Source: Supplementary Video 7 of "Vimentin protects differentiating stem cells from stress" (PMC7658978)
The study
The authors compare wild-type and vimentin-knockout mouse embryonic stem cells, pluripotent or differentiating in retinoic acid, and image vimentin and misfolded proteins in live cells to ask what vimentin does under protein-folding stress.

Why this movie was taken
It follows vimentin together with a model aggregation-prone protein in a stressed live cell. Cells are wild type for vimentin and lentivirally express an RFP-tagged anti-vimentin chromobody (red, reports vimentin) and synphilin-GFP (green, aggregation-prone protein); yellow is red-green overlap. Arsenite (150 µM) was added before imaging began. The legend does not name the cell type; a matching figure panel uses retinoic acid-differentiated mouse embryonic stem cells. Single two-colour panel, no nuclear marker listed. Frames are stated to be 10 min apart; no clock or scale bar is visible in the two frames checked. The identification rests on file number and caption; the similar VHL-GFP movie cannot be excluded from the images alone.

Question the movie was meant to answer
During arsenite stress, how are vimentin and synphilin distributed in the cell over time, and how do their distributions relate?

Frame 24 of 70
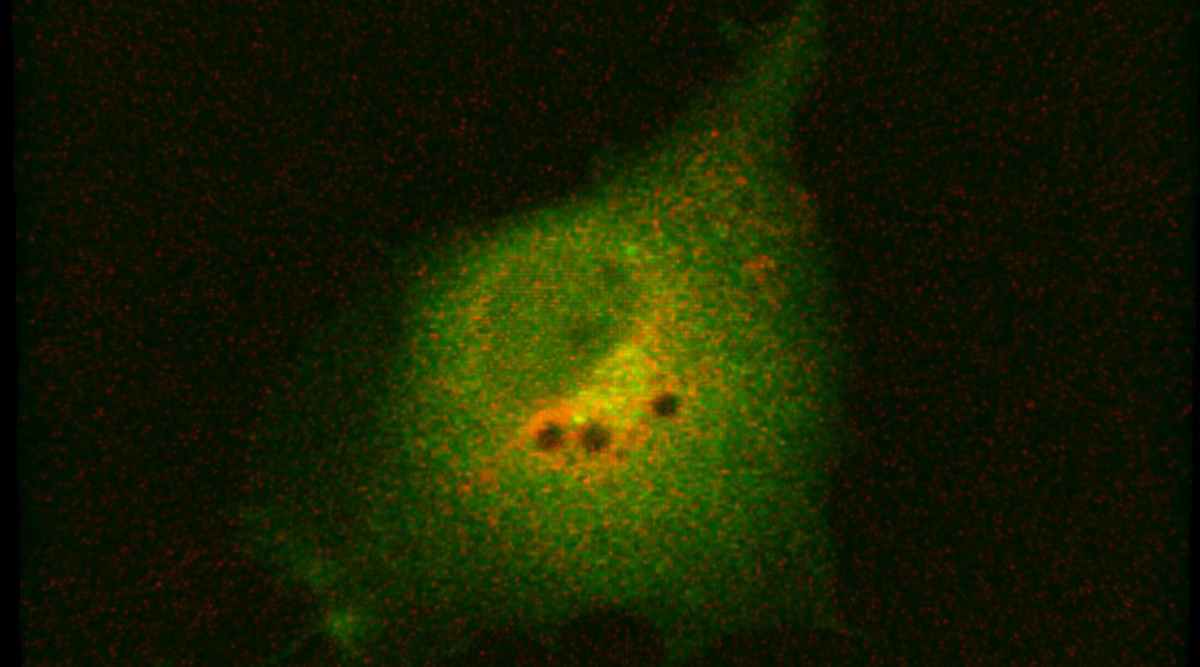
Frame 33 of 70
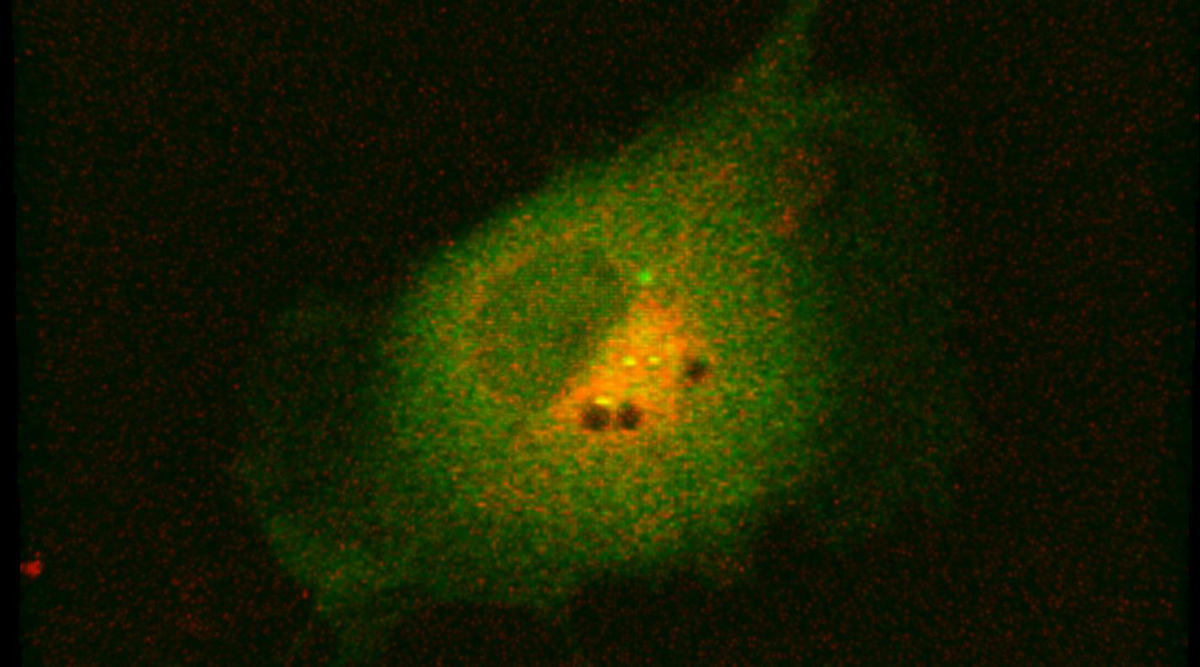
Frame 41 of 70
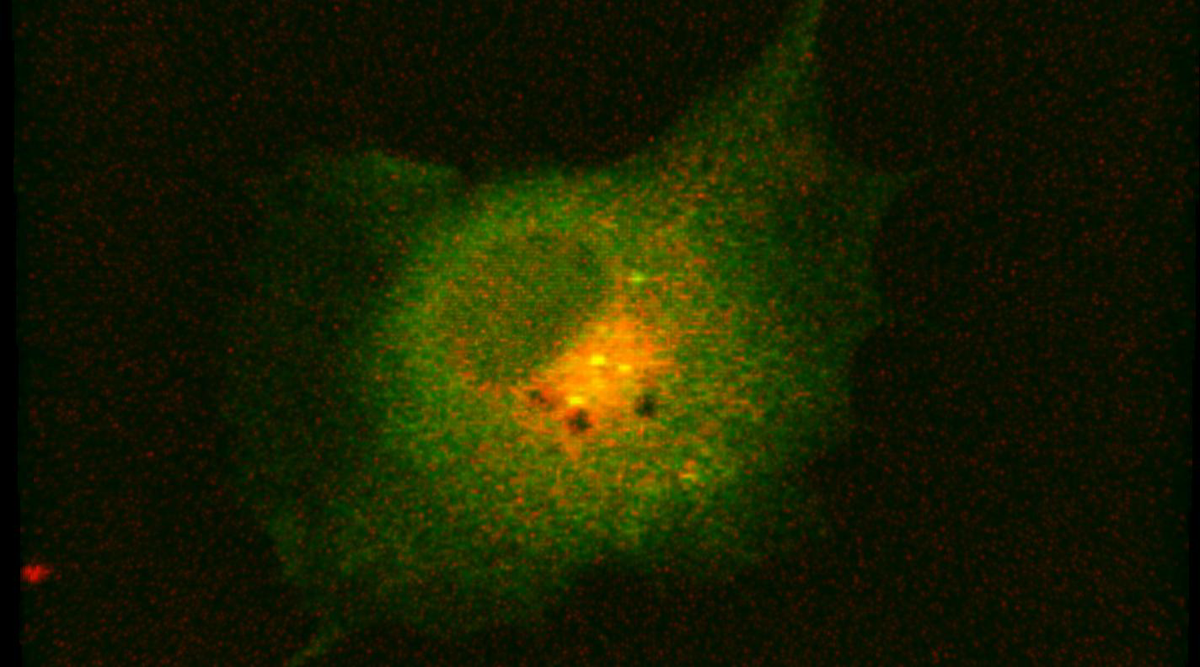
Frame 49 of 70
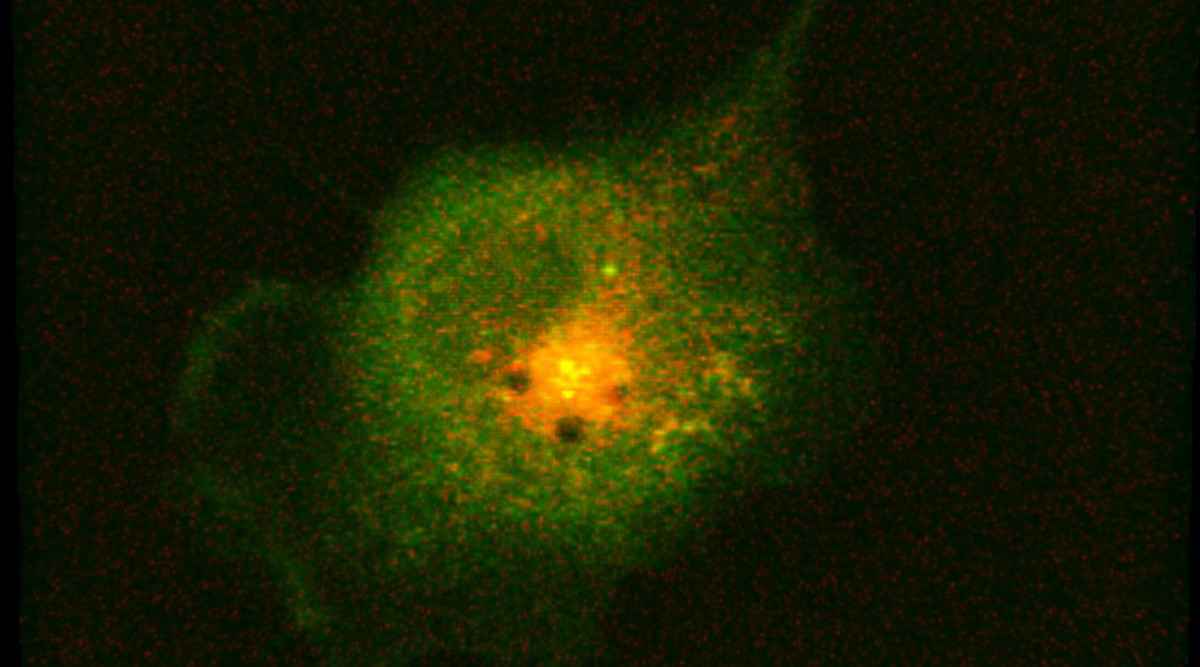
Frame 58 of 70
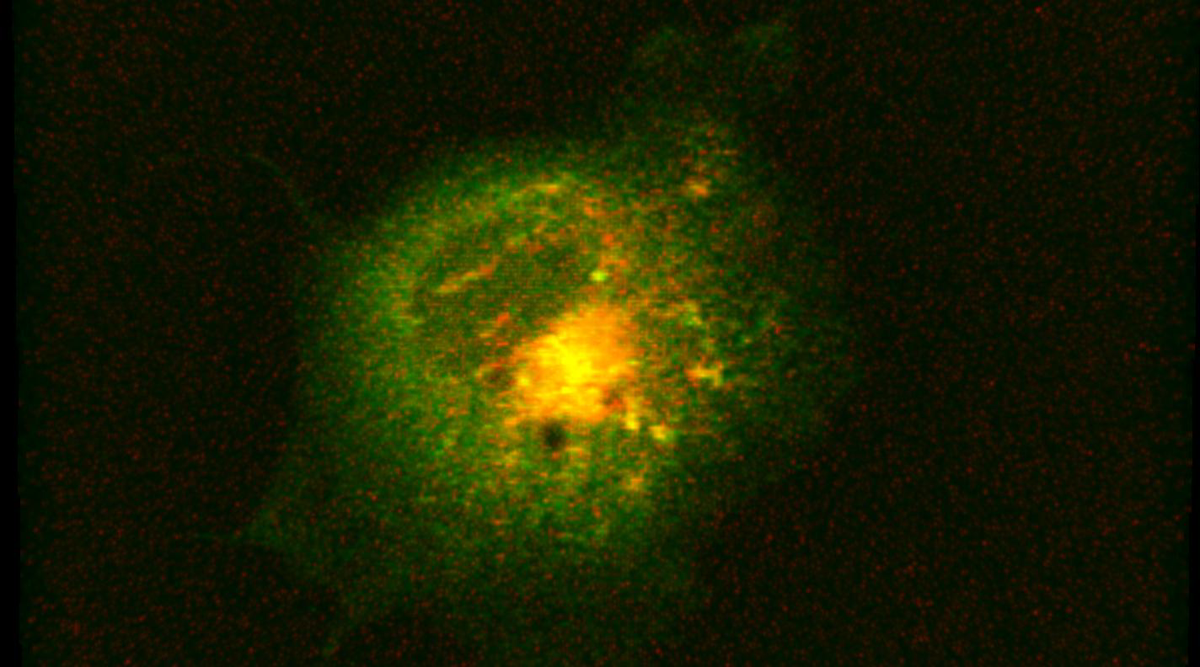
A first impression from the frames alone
A vimentin-poor synphilin focus persists apart from the collecting site, then gains a vimentin link. A single bright synphilin focus with little vimentin recurs at the nuclear edge from about frame 20. It stays separate while inner foci only a short distance away converge and merge. From about frame 62-64 a vimentin-rich strand from the mass reaches it, yet it still keeps its own identity. This could be a second quality-control compartment, an aggregate anchored to the nuclear envelope, or one that lacks transport adaptors. Its long independence despite proximity suggests that capture by the vimentin site is selective.

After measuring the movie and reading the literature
One synphilin spot waits outside the vimentin cage
In one stressed cell, one small clump of an aggregation-prone protein sat at the edge of the nucleus for most of the recording with little or no vimentin, close to the vimentin mass that collects such clumps, and lay on a vimentin strand only near the end.

This rests on one focus in one cell and one plane; the tests that would separate the explanations (3D stacks, GFP-only control, centrosome, lamin and chaperone markers, FRAP, counts over cells) cannot be run on these files.

During arsenite stress, vimentin in this cell retracts to a mass beside the nucleus and synphilin collects there. One synphilin spot does not follow at once. It is recognisable from frames 17-20 at the upper-right shoulder of the nucleus, grows two- to three-fold in contrast and was followed in 51 of 52 distinct frames. Repeated frames and saturation do not explain it.

"Vimentin-poor" holds; "vimentin-free" is not proven. A faint red dot coincides with the focus throughout. Relative to green it is 0.41-0.59 until frame 62, like the thin cell edge at 0.53-0.60, while other outside foci carry more than twice as much. Yet this red beats 95% of random positions in 25 of 44 frames before 63, and fine green ruffles gave too noisy a spillover estimate. From frame 63-64 a red strand runs through the focus, the ratio rises to 0.7-0.9, and 7 of 7 frames beat random. The bridge measure weakens again at 69-70 and had transient highs at 33-34 and 44-46.

The separation is looser than described. Focus and mass draw closer between frames 25 and 33, hold a gap that dips to 4 px once, and touch at this threshold at frames 67-70. The contrast with inner foci that "converge and merge" was not confirmed.

The simplest reading is an early aggregate outside the reach of the filaments, met late by a strand. That the missing filament caused the wait, or that the strand moved it, is inference. It fits the authors' own model, in which filaments hold and drag aggregates into the cage, and resembles loose dots beside strands in Video 11. A centrosomal spot, envelope anchor or second compartment remains possible; "selective capture" is not needed.

The focus is visible, unremarked, in four panels of Figure 2b. That figure labels this span as about 50 min, whereas the movie legend implies about 8 h, so how long it waited is unknown. None of five other movies shows a clear repeat by eye. Small synphilin inclusions outside vimentin-caged aggresomes (PMC3527391) and fragments beside an aggresome (PMC6322900) are known. What is added is one time course: a modest, single-cell case.

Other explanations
(1) Centrosome or other fixed perinuclear organelle (about 15%): for, one small spot with a fixed place; against, the vimentin mass, which usually surrounds the centrosome, lies elsewhere. Untested: no centrosome marker. (2) Nuclear-envelope anchor (about 12%): for, constant place at the nuclear shoulder; against, crowding between nucleus and mass explains it too. Untested: no lamin, envelope distance not measurable. (3) Distinct quality-control compartment or selective capture (about 8%): for, long vimentin-poor persistence; against, late vimentin and contact with the mass. Untested: no Hsp70, ubiquitin or FRAP. (4) Non-synphilin green body (about 5%): for, red stays at about spillover level; against, not tested by any GFP-only control. (5) Already inside or linked to vimentin in another plane (about 5%): for, early above-random red and bridge signal; against, low ratio. Untested: no 3D. Noise, drift, saturation and splice artefacts were checked and do not explain the spot.

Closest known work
Nearest opened: PMC7658978 (source; passages and Fig 2): same cell and same capture model; focus not mentioned. PMC3527391 (opened at passages): synphilin-1 forms small cytoplasmic inclusions distinct from perinuclear, vimentin-caged aggresomes, and the small ones are more stable; same two classes, but no live timing of vimentin contact in the passages read. PMC6322900 (opened at passages): polyQ aggregates move mostly by diffusion, fewer than 3% by active transport, and unconnected fragments lie beside the aggresome; different protein, vimentin not followed in the passages read. PMC4544019 (opened, one passage): JUNQ, IPOD, aggresome classes. PMC9033585 (abstract only). The Ogrodnik JUNQ/vimentin paper is known from memory and was not found by search. Left as new: one time course in which a vimentin-poor synphilin focus persists beside the collecting mass before lying on a vimentin strand.

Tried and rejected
First automatic track drifted into the vimentin mass before frame 38 and was discarded; redone with hand-checked anchors. Nuclear outline too ragged to measure envelope distance. Counts inside the mass did not show merging, but late frames saturate (22% green, 57% red pixels of the mass at frame 68), so merging is not disproved. Random-position test for red came out partly against 'vimentin-free' before frame 62. Other movies were viewed, not tracked. Searches for vimentin-cage escape, JUNQ inheritance and nuclear-envelope-tethered aggregates gave no matching report.

